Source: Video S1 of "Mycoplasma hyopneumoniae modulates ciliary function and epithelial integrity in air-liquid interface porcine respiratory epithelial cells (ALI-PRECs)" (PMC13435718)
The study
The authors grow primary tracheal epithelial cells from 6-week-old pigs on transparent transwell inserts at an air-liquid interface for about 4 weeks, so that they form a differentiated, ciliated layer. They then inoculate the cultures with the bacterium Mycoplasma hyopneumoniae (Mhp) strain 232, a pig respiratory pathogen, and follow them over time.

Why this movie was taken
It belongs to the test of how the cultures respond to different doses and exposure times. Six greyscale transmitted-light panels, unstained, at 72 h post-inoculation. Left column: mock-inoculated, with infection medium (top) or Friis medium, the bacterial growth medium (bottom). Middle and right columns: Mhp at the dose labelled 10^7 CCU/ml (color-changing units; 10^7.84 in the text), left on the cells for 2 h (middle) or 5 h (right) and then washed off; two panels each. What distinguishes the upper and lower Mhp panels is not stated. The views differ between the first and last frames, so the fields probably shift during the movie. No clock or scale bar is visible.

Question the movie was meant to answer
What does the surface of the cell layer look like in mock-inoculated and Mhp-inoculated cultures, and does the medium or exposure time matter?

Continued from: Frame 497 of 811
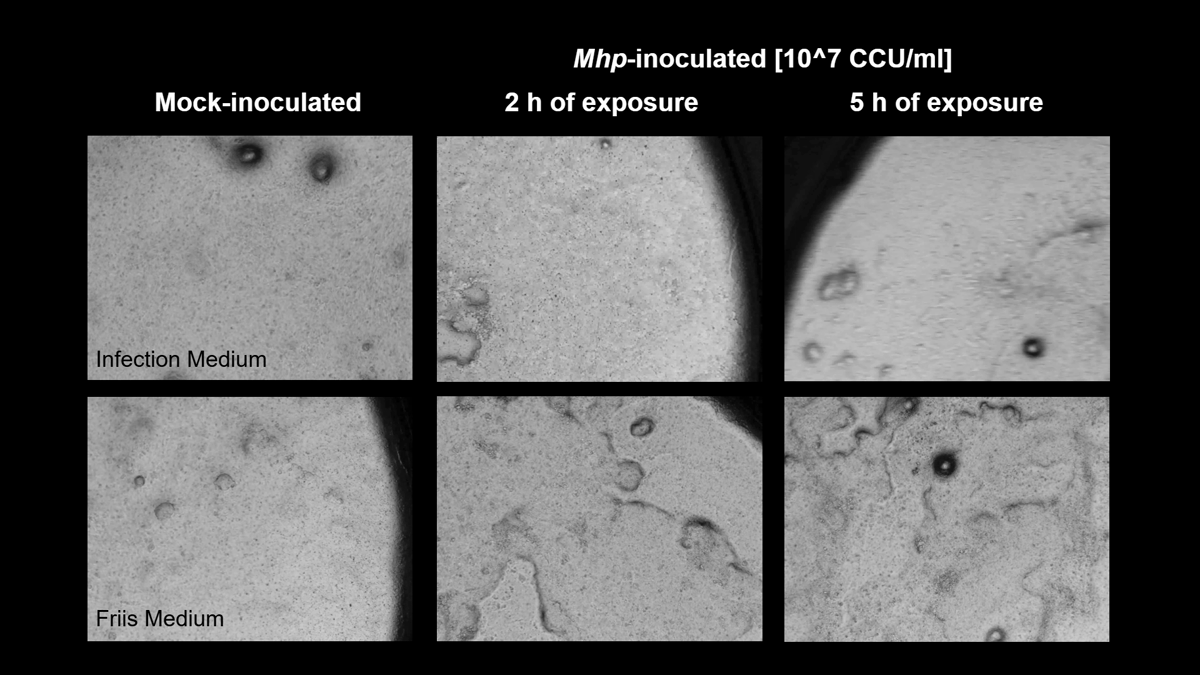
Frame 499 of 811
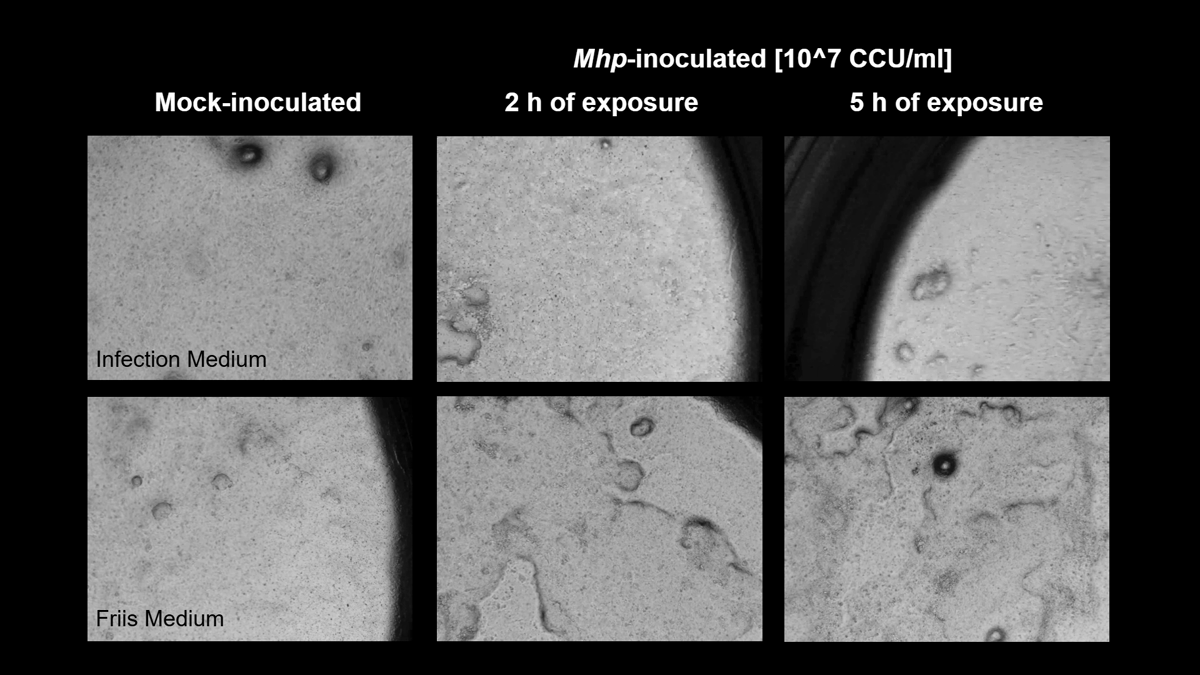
None of the epithelia visibly changes over these two frames; essentially only the milder 5 h culture moves, sliding farther toward its wall. The ring-shaped bodies, the small creases and the granular cluster keep their spacing, so they are attached to the same layer and nothing is peeling or being shed.

With less motion blur, short rods reappear around the granular cluster, and many lie obliquely to the direction of travel, so blur did not create them. Their mixed orientations argue against wrinkles from one tension direction, but their length makes ordinary single epithelial cells unlikely; spread, spindle-shaped cells or mucus strands both remain possible. The rods thin out toward the wall, leaving a smoother strip around the ring-shaped bodies. That strip may hold few cells, whereas Friis-medium epithelium keeps its fine grain up to the wall; residual blur could also smooth it, so bare membrane remains unproven.

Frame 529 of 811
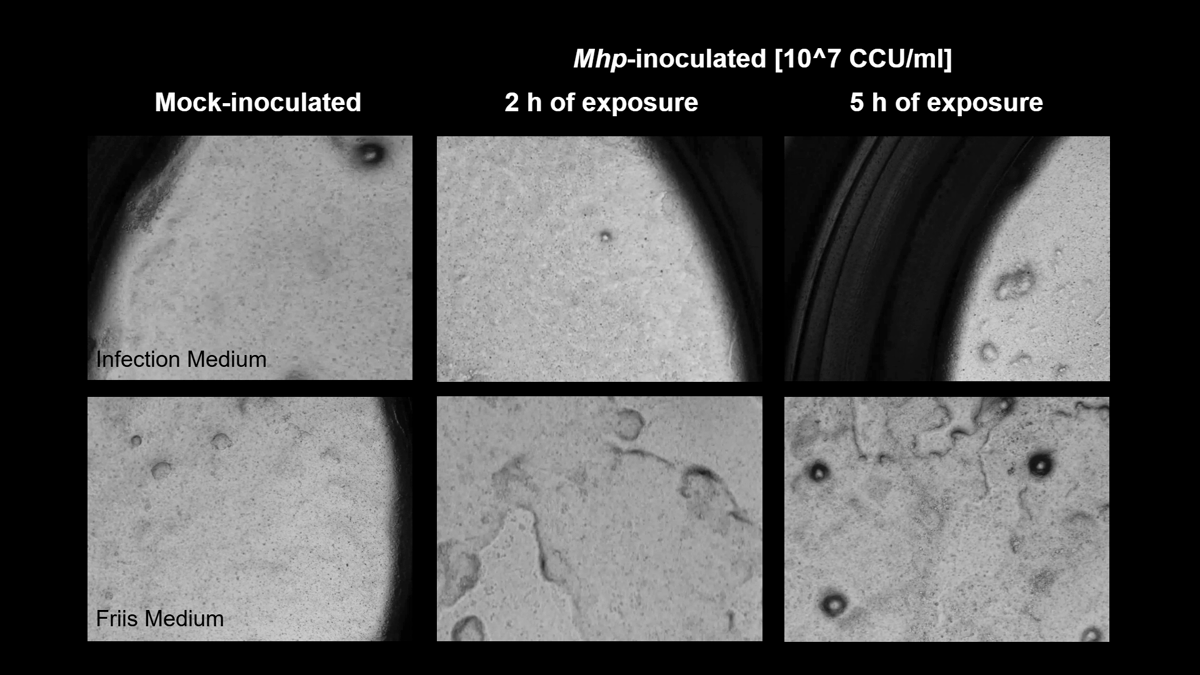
Mock-inoculated epithelium is not flawless at its rim. As the infection-medium field follows its wall, the dark, rough material seen there a little earlier continues along another stretch, and a faint, wavy ridge runs below it. The material could be piled-up cells, mucus or debris; the ridge suggests slight lifting or uneven attachment. Minor edge irregularity thus occurs without bacteria, so the faint rim boundaries in the 5 h cultures are weaker evidence of infection. The sheet inside remains continuous, without the long interior borders seen after Mhp.

In the second 2 h layer, the tongue-shaped outline encloses a slightly paler area, scattered with small rounded bits, that widens away from its tip, with a dark, thickened margin on one side. That fits a gap with a partly folded-back edge, but the bits may be remaining cells or debris, so clean membrane is not shown. The first 2 h layer stays even along more wall. The heavily affected 5 h culture has more bright-centred spheres among its borders. No edge visibly advances or retracts.

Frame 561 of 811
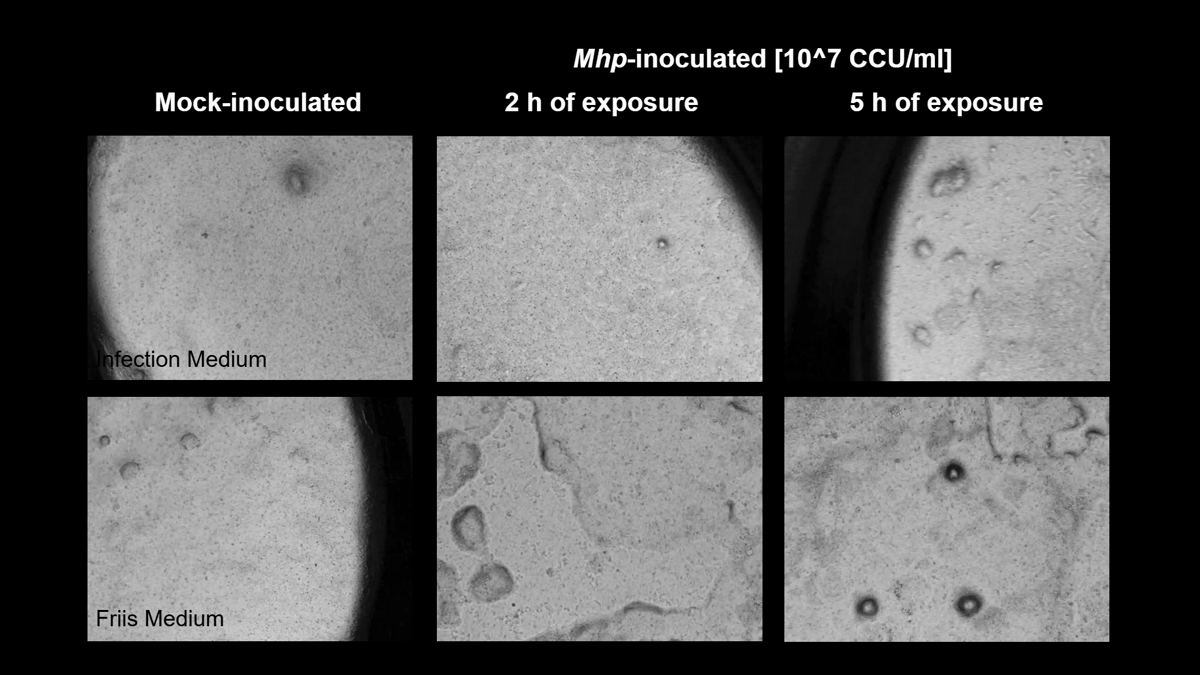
Second 2 h epithelium appears to have broken into separate islands around its tongue-shaped gap, although nothing moves within the layer. As the field travels, the pale area proves broad: the thickened margin fades into a faint border on one side, rounded, dark-rimmed bodies line the other, and another partly thickened border lies beyond. The bodies are greyer than the area between them, so they may be remnants that stayed joined and contracted into compact patches after losing their neighbours. Cysts or mucus clumps could look similar, and specks in the pale area may be debris or remaining cells.

In the heavily affected 5 h culture, spheres and winding borders shift together, and the newly seen sheet has few borders, so its damage is clustered. The milder 5 h layer keeps its rim-side rings, with short outlines and coarser texture farther inward.

Infection-medium epithelium is continuous along another stretch of wall, which makes its rough rim patch look local. The first 2 h and Friis layers stay largely even.

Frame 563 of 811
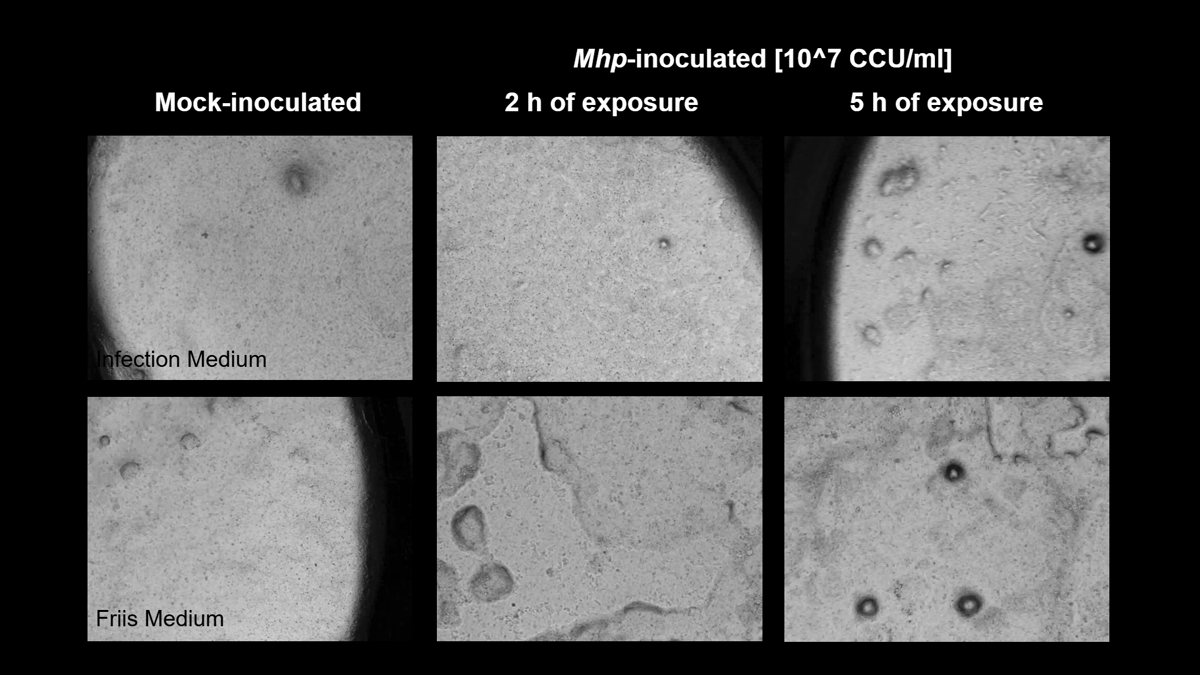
None of the epithelia visibly changes over these two frames; essentially only the milder 5 h field moves, sliding inward from its wall. The rim-side rings, short creases and fan of rods around the granular cluster keep their spacing, so this layer is neither peeling nor shedding here.

The coarser-textured sheet in that culture ends toward the wall at a faint, curved border, with a paler, smoother strip beyond it. This supports a rim-side zone with fewer or flatter cells, although uneven height or lighting near the wall could contribute. A second faint, curving line lies farther inward, with similar texture on both sides, so it is more likely a shallow fold or mucus strand than the edge of a gap; motion blur limits that reading.

The dark, bright-centred sphere coming into view is the one already seen beside the long fold, still in its place on the layer. It matches those in its sister and in the infection-medium mock, so it is no evidence of infection damage.

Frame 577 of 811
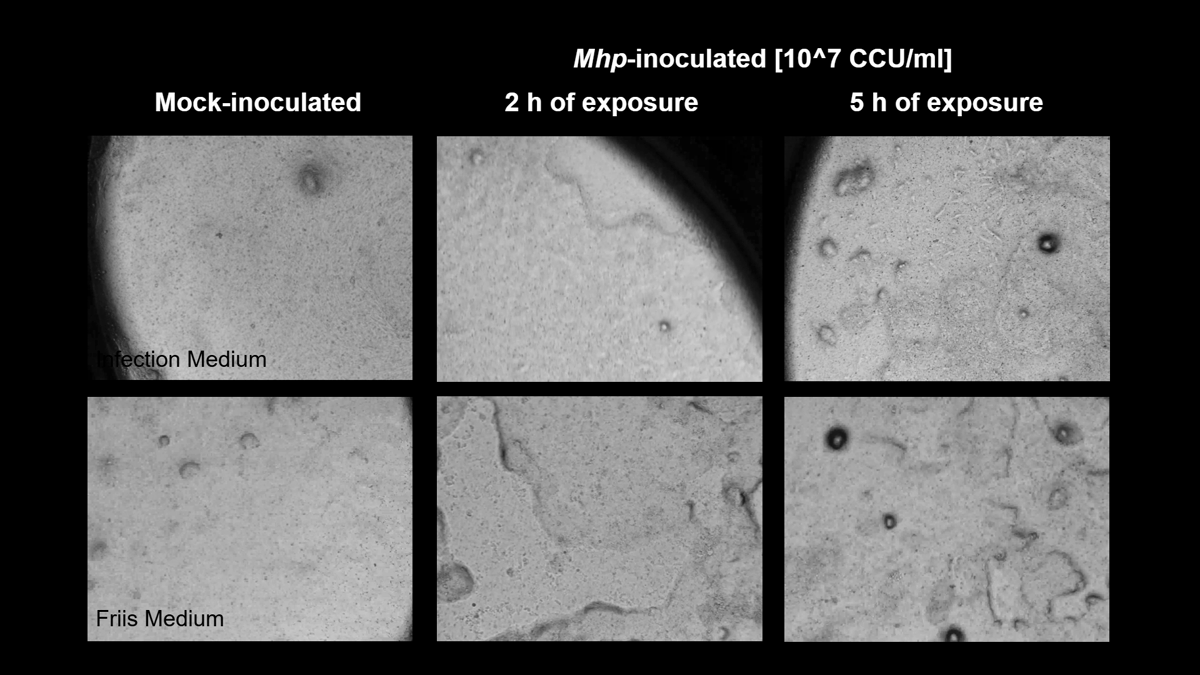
The first 2 h epithelium has a local free edge at its rim. As the field follows the wall, a wavy, slightly thickened border appears, cutting off a pale, nearly featureless pocket before rejoining the wall. The sheet has probably lost its anchorage there and pulled inward, as the second 2 h layer did over a longer stretch. However, the rough rim of the infection-medium mock means one edge defect is weak evidence by itself.

The heavily affected 5 h layer is stronger evidence, because winding borders and a scalloped, closed outline lie within its sheet, away from any rim. The scalloped outline is one already seen, back in view with its shape unchanged beside the spheres. The second 2 h layer reveals another dark, folded border beyond its pale area.

With the milder 5 h field at rest, its rim-side strip shows fine specks and grain, so part of the smoothness I described was motion blur; cells or debris remain there. Newly seen Friis epithelium is continuous. No edge visibly advances or retracts.

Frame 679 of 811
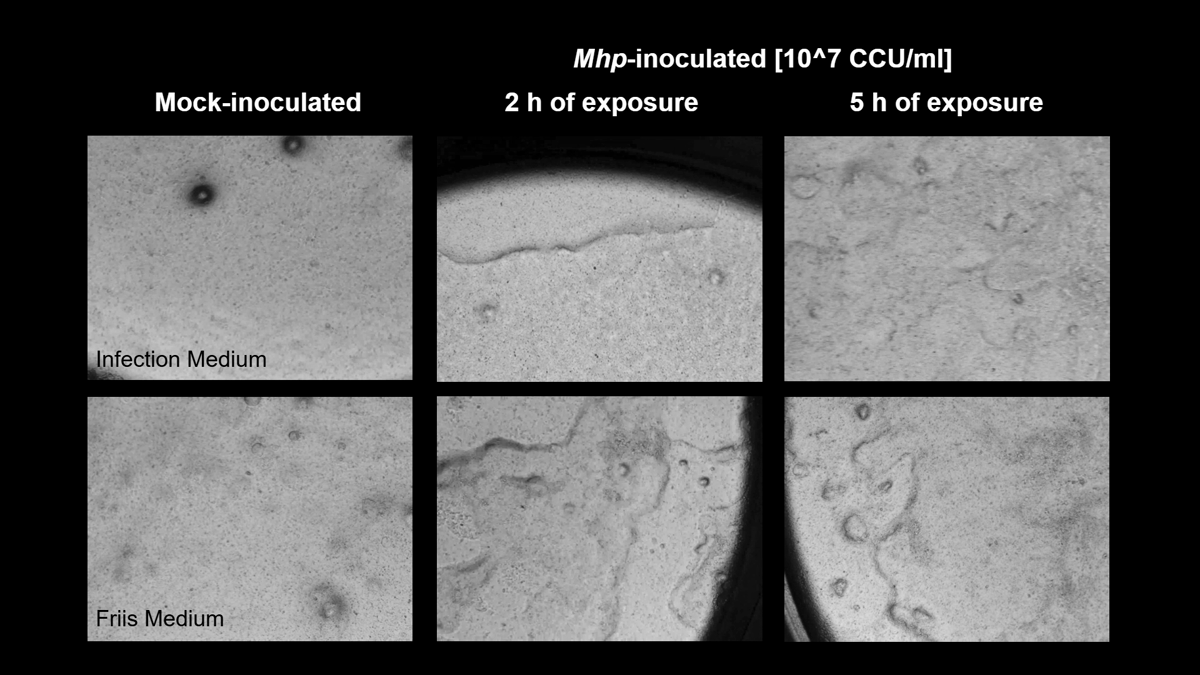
Loss of anchorage at the rim recurs in the first 2 h epithelium. Past the pocket seen earlier, which keeps its outline as the field travels, the sheet still reaches the wall, then parts from it along a second, longer free edge. That edge is dark and thickened along much of its length and fades at one end. With the field at rest, the sheet is finely grained inside it and the strip outside is smoother, which fits retracted epithelium and probable bare membrane.

The heavily affected 5 h layer is fairly even across part of its interior, but at another stretch of wall a scalloped border again runs along the rim, with ring-shaped bodies outside it. In the second 2 h layer, borders meet at a granular patch and one reaches the wall, so gaps probably connect. Creases and loops now fill the other 5 h field, so "milder" understated its damage.

Infection-medium epithelium again has rough material at its rim, but both mock interiors remain continuous. No edge visibly advances or retracts.

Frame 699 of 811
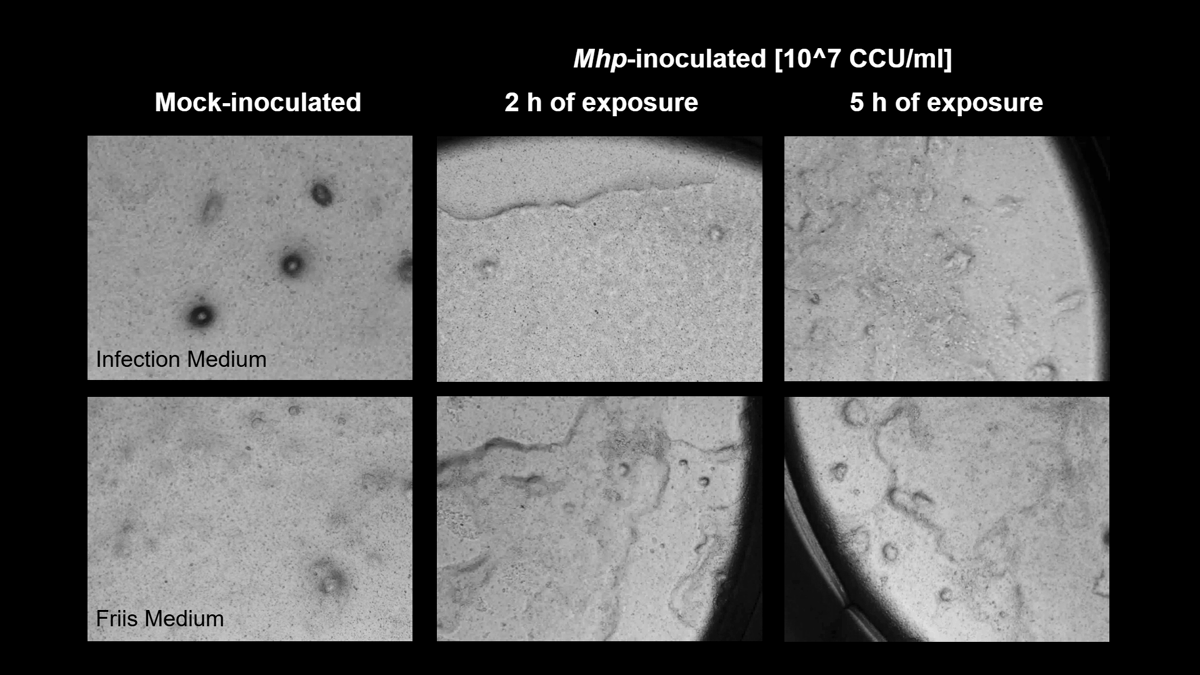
The milder 5 h epithelium probably loses its rim in a different way from the 2 h sheets. Its field has returned to the stretch of wall where the loose band of irregular outlines was seen, and the marks there lie unchanged. Coarse tissue with scattered bright grains gives way raggedly to a paler, smoother strip holding a few small curled or ring-shaped bodies. No continuous thick lip marks the transition, unlike the free edge of the first 2 h layer, so cells here may have loosened from one another and been lost in pieces rather than rolling back as a joined sheet. Adherent mucus or debris could also produce the grains, and the mock layers too look somewhat paler and smoother toward their walls, so bare membrane is unproven.

In the other 5 h layer, the scalloped border follows the wall farther and then fades into grained tissue, so detachment probably varies along the rim. The first 2 h layer's free edge and nearby mounds shift by the same amount, which shows no retraction; the second is unchanged.

The infection-medium field overlaps the one it started with, and most of its dark bodies are those seen then, in the same arrangement. They are stable, attached structures unrelated to infection. Friis epithelium is unchanged.

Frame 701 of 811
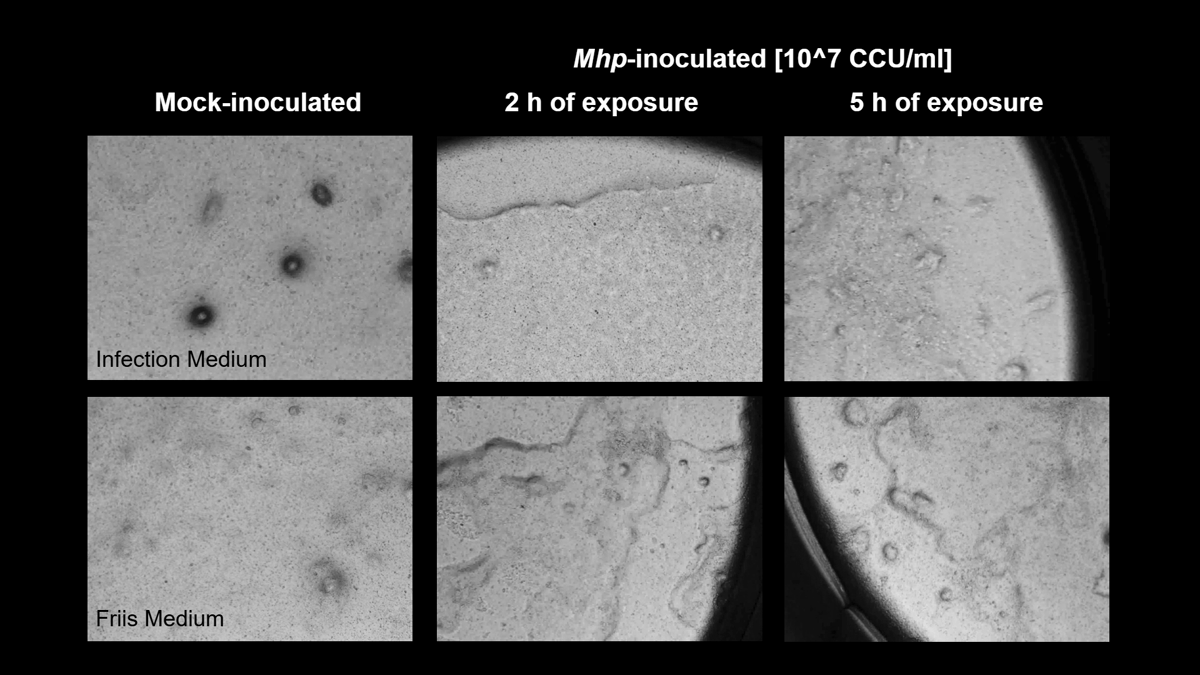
None of the epithelia visibly changes over these two frames; only the milder 5 h field moves, sliding so that more of its insert wall comes into view. The coarse, grainy tissue, the angular body at its ragged margin and the curled and ring-shaped bodies in the paler strip all shift together and keep their distance from the wall. The margin is therefore not retreating, and the bright grains are held on the layer rather than drifting in the fluid. They could be rounded cells still partly attached, or adherent mucus and debris.

My suggestion that cells here are "shedding in pieces" is thus an inference from the ragged margin, not something seen: no cell leaves during this interval. The strip's fine specks travel with the insert too, but similar specks lie across the mock layers, so they cannot show whether the strip still carries cells or is bare membrane.

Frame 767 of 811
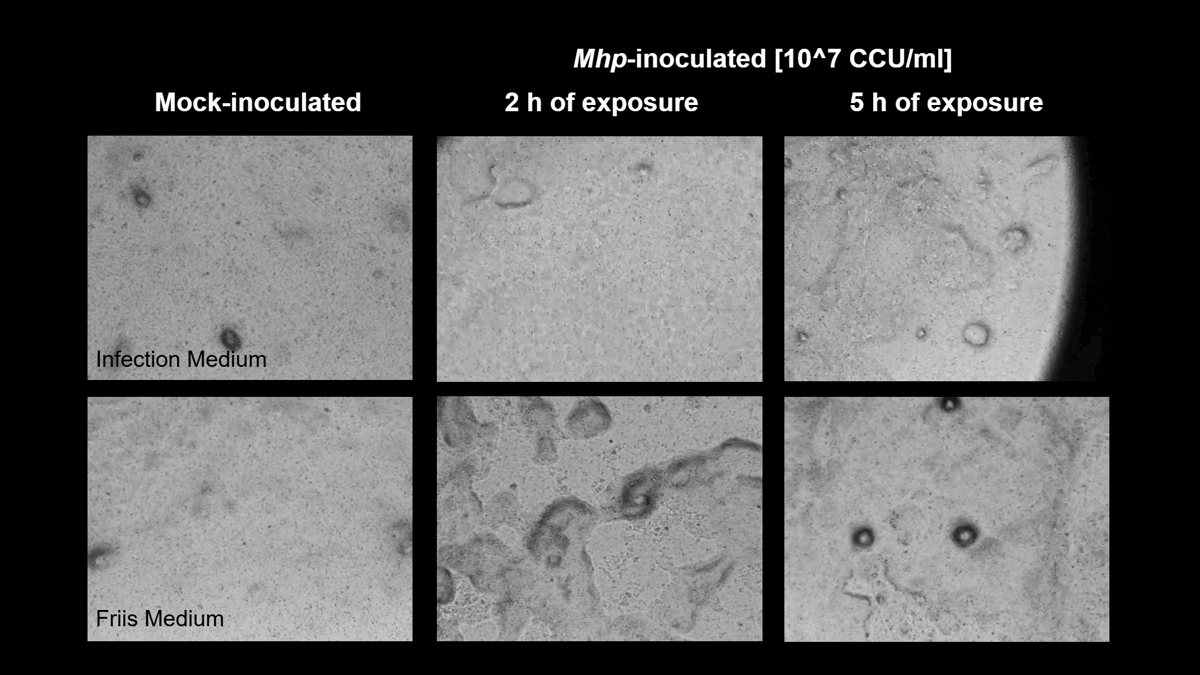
The second 2 h epithelium has broken up most severely here, and its remaining sheets look rolled and bunched. As the field follows the thick border on the far side of the large pale gap, the edge becomes a twisted, scroll-like cord; the dark, rounded islands beyond it include one seen earlier across that gap, and more lie farther along. Cohesive tissue freed from its support would coil and compact like this, probably through actomyosin tension, and the islands' darkness fits thicker tissue. The ground between them is coarsely pebbled, so "probable bare membrane" was too simple for this gap: rounded cells, debris or residual basal cells may remain. The cord and islands keep their spacing, so no coiling is seen happening.

The first 2 h layer keeps its free edge unchanged until it leaves view; farther inward, a small lobed outline with one thickened margin suggests a local lift or gap within an otherwise even sheet. The milder 5 h layer's ragged margin continues along its wall, while its sister is back at a pair of spheres seen earlier, with a small angular outline amid fairly even interior. Both mock layers remain continuous.

